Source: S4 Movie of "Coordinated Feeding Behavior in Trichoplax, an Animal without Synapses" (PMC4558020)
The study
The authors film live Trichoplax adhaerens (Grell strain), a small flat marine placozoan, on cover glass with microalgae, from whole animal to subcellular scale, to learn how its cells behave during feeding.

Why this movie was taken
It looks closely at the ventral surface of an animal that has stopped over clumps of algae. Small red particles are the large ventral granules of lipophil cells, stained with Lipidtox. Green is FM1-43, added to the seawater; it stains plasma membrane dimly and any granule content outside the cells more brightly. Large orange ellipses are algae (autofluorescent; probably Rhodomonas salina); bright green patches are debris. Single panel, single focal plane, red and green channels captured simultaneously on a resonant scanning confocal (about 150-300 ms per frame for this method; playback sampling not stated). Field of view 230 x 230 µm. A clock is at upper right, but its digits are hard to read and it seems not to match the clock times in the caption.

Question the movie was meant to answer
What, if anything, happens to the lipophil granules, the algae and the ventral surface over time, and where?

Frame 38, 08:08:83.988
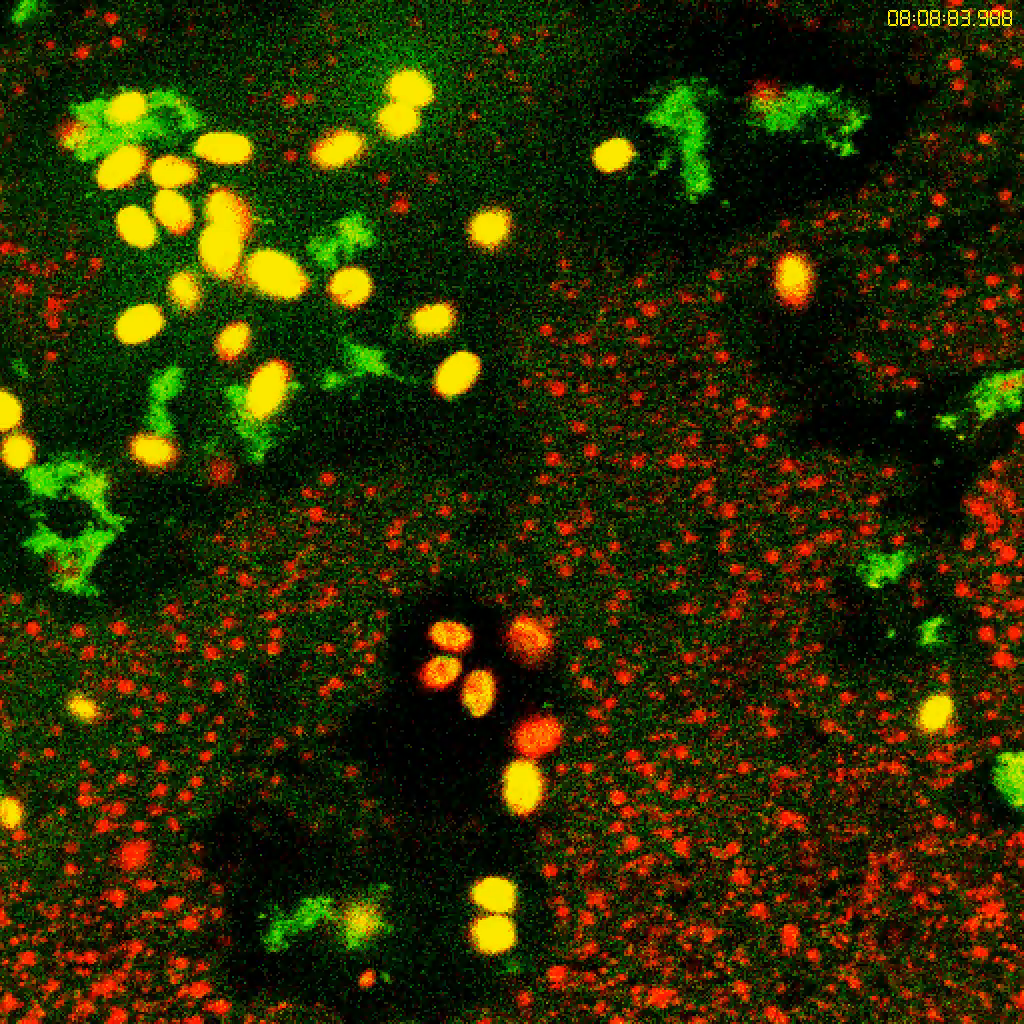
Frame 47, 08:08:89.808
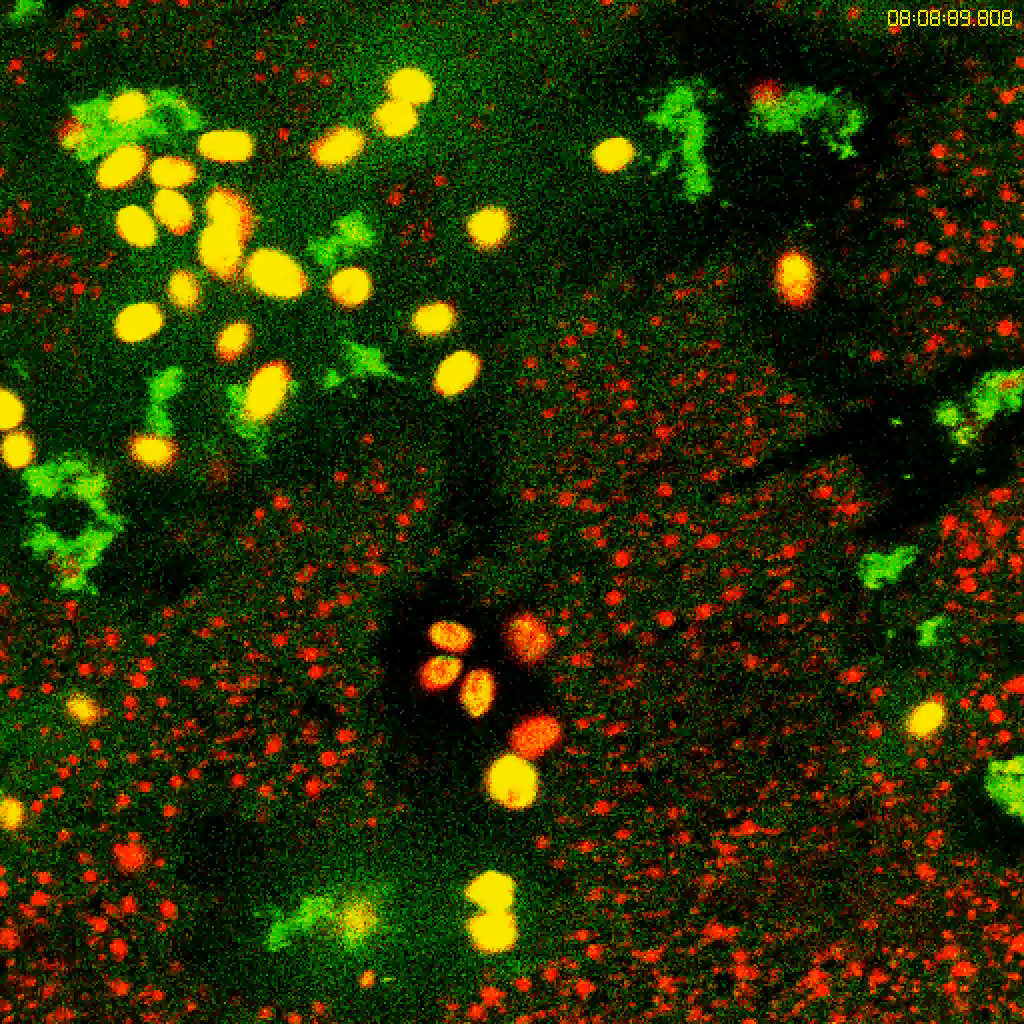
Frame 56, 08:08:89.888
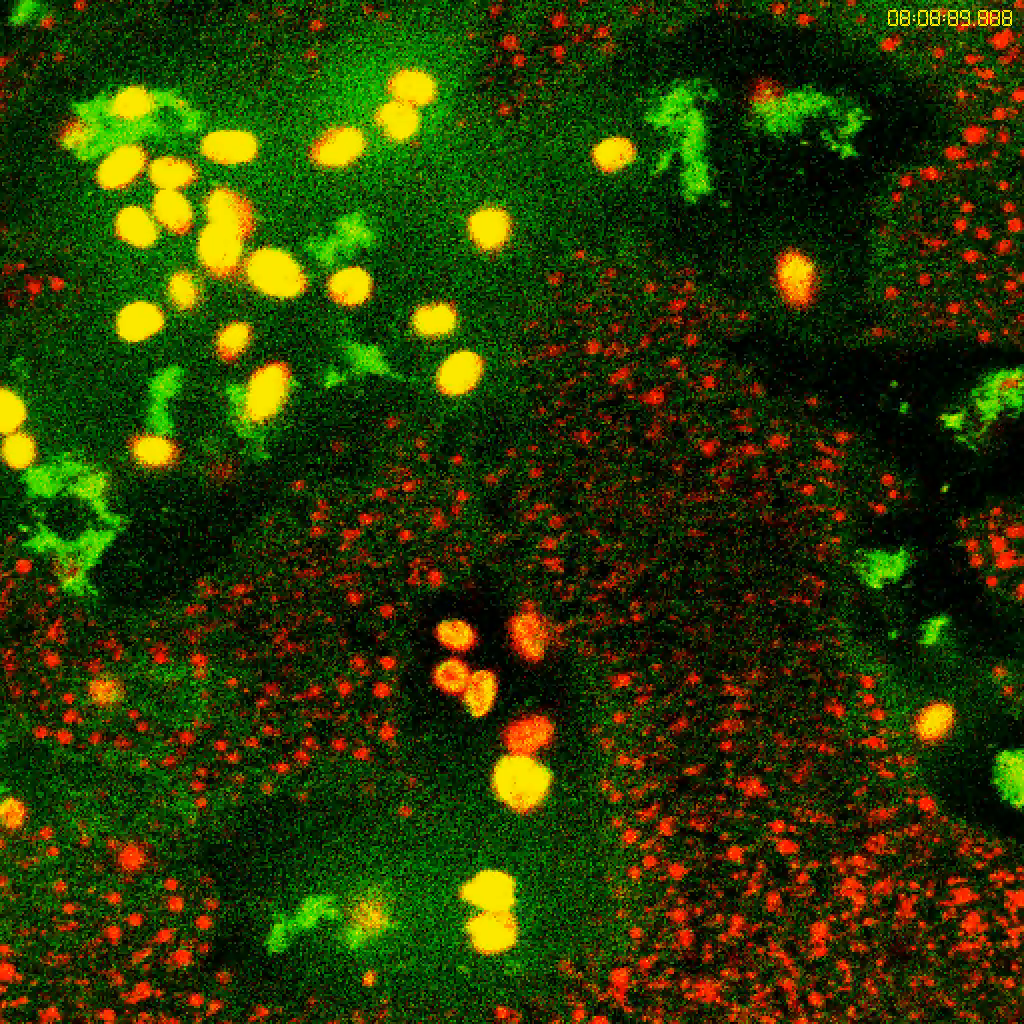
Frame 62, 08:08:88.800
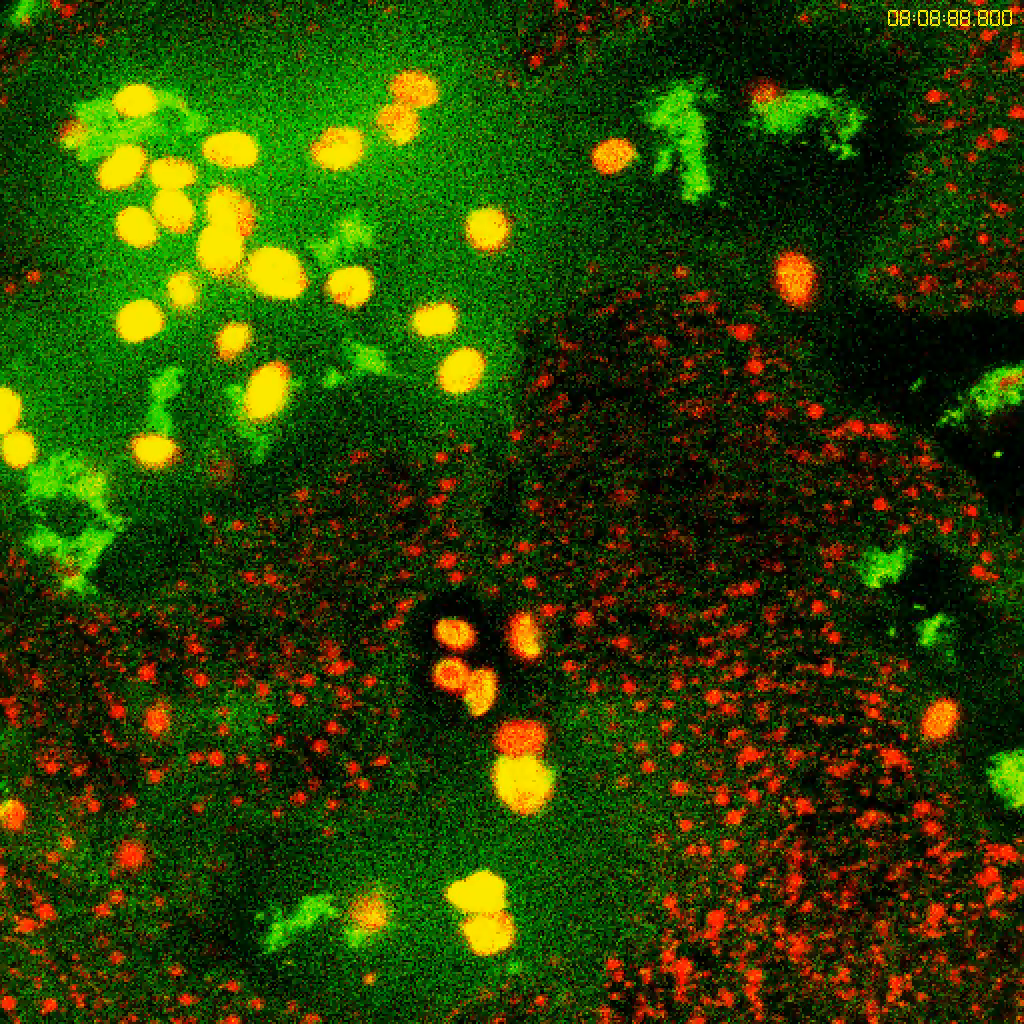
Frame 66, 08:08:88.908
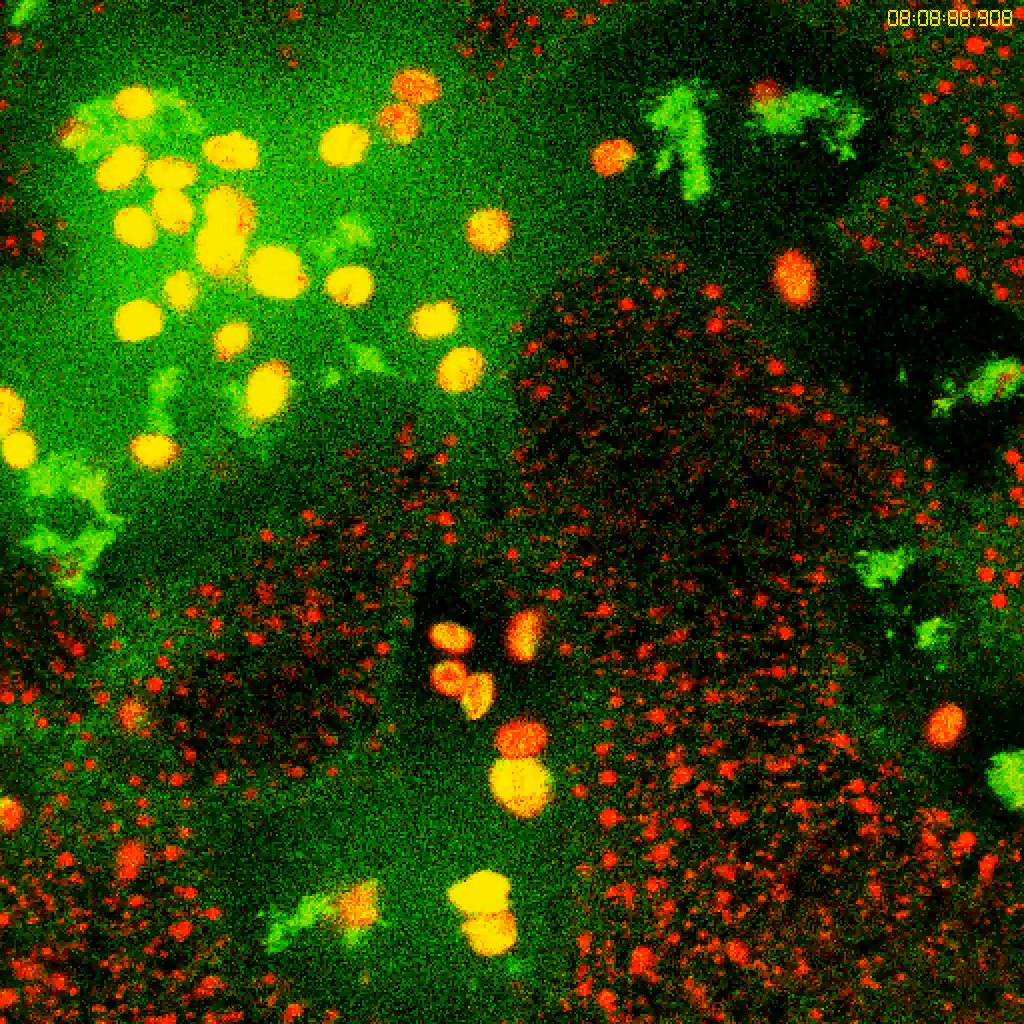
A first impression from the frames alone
Delayed swelling of lysed algae follows the FM1-43-channel haze from pocket to pocket. The lower pocket algae were dye-filled by about frame 10 but kept their oval shape until about frame 40; the cell below the central group then became round and much larger as haze grew there. Late in the movie (about frames 60-66) some upper left algae, such as the tilted oval beside the uppermost pair, also look rounder and broader as haze strengthens. Adjacent unfilled algae do not swell. The lag suggests a second step after permeabilisation, possibly enzymes that soften the cell covering, perhaps from gland cells. This would separate a killing phase from a digesting phase.

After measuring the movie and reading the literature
Three killed algae swell late under feeding Trichoplax
Under a feeding Trichoplax, 3 of 25 measurable brightened algae clearly swelled some 30 frames after brightening, while green haze (probably algal pigment leaking out) rose around them; why they swell is untested, and swelling at lysis plus a separate later trypsin step are already published.

No test of cause can be run on this file: there is no z-stack, readable clock, enzyme reporter or animal-free control. What follows separates what is seen from what is guessed.

When Trichoplax pauses over Rhodomonas, lipophil granules are released and nearby algae brighten. The first reader saw that some brightened algae swell later, following a haze from pocket to pocket, and proposed a second, enzymatic step.

Late swelling is clear in 3 of 25 measurable filled algae, all in the lower pocket. All were bright by frame 10. The best holds about 96 um2 to frame 38 and reaches 145 um2, widening from 9.2 to 12.8 um without shortening and with a sharp red edge. Its two lower neighbours also grow (half-max 1.31 and 1.74) but turn lobed rather than round. Elsewhere the effect is weak: with local background removed, the median gain over all 25 is 1.08 and one of four unfilled controls reads the same. The named upper-left oval grows x1.20 and rounds. One plane cannot exclude rotation for such small gains.

The haze evidence is mixed. In the lower pocket, haze and area rise together, haze perhaps a few frames earlier at the most sensitive threshold; growth occurs in 19 of 22 algae in strong haze and 0 of 3 in weak haze. But the amount of growth does not follow the amount of haze (rho 0.03 by area, -0.18 by half-max), and the upper patch hazes first yet swells later and less. So the haze does not carry swelling from pocket to pocket. Haze is brightest beside algae and falls outward, and five algae lose a quarter to a half of their green while keeping red. I read haze mainly as leaking pigment, as the authors describe. Four of those five barely grew, so leaking and swelling can part company.

Passive water entry after permeabilisation is the simplest cause, but it is inferred. S3 Movie has one of two measured algae enlarging, with no hold.

The source paper's text does not mention swelling, nor do Figs 2-4 plot it. A 2025 paper reports algae that "swelled, lysed" by 5.7 s, and a trypsin signal only from about 40-60 s, with digestion of lysed but not intact algae. Killing and digesting phases are therefore already separated in print, and swelling there comes before detectable trypsin. What remains is a hold of about 30 frames before strong swelling, in three cells of one movie.

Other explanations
1. Second enzymatic step softening the covering (first reader). For: the delay after brightening; haze and growth rise together in the lower pocket (r 0.98-0.99) and 19/22 vs 0/3 algae grow in high vs low haze; trypsin is secreted late in feeding. Against: trypsin is detected only about 40-60 s after granule release, whereas algae already swell at 5.7 s; the lag here is about 5-9 s if frames are 150-300 ms unskipped (inference, time base unverified); growth does not scale with haze. Enzymes were not imaged, and only trypsin was reported in 2025, so other enzymes are not excluded. About 0.15. 
2. Rotation, flattening or focus. For: single plane; unfilled cell 31 goes AR 0.73 to 0.94 at area x0.96, so rotation occurs. Against for cell 35: both axes grow, red edge stays sharp, unfilled neighbour 36 reads only 0.98-1.08. About 0.15 for the lower three, about 0.4 for the small gains. 
3. Saturation or haze widening the outline. For: the median gain falls from 1.11 to 1.08 when local background is subtracted, and p from 0.0006 to 0.036. Against for the lower three: half-max 1.31-1.74. About 0.05 for those, about 0.3 for small gains.

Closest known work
PMC12013895 (opened; PLoS One 2025; preprint PMC11452194 not opened). Same: Trichoplax on Rhodomonas salina, LipidTOX and FM1-43; algae near granule secretion "swelled, lysed, and became intensely stained" by 5.7 s; unlysed algae unchanged; BZiPAR trypsin reporter rises from about 40-60 s, so killing then digesting is published, with the type of reporter the first reader proposed; enzymes assigned to central ventral epithelial cells. Differs: no size-versus-time curve or hold between brightening and swelling in the passages read. 
PMC6737977 (opened): trypsin, chymotrypsin and phospholipase A2 placed in lipophils (later reassigned in PMC12013895); no swelling in passages found. 
PMC4558020 (source, opened): lysis and leakage, no swelling. 
PMC2810232 (opened): Rhodomonas lysis by dinoflagellate compounds, no swelling kinetics in passages found. 
PMC5682879 and PMC6024578 (abstracts only): swelling versus lysis after pore formation in other cells. 
Left as new: only the hold of about 30 frames before strong swelling in three algae.

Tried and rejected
First script returned nothing, re-run as a check. Cells 12, 13, 25, 29, 47 excluded for merging or unstable outlines. Claim that cell 35 swells before its haze: withdrawn, depends on threshold. Claim of general swelling: narrowed, because half-max gives median 1.08 and overlaps one control. Claim of no relation between haze and swelling: narrowed to amount and between-cell onset, since presence of haze does go with growth (19/22 vs 0/3). Claim that four green-losing algae did not grow: restated as 5 green-losing algae, one of which grew clearly. Early area growth at f11-30 not claimed, as it coincides with brightening into saturation. Clock unreadable.

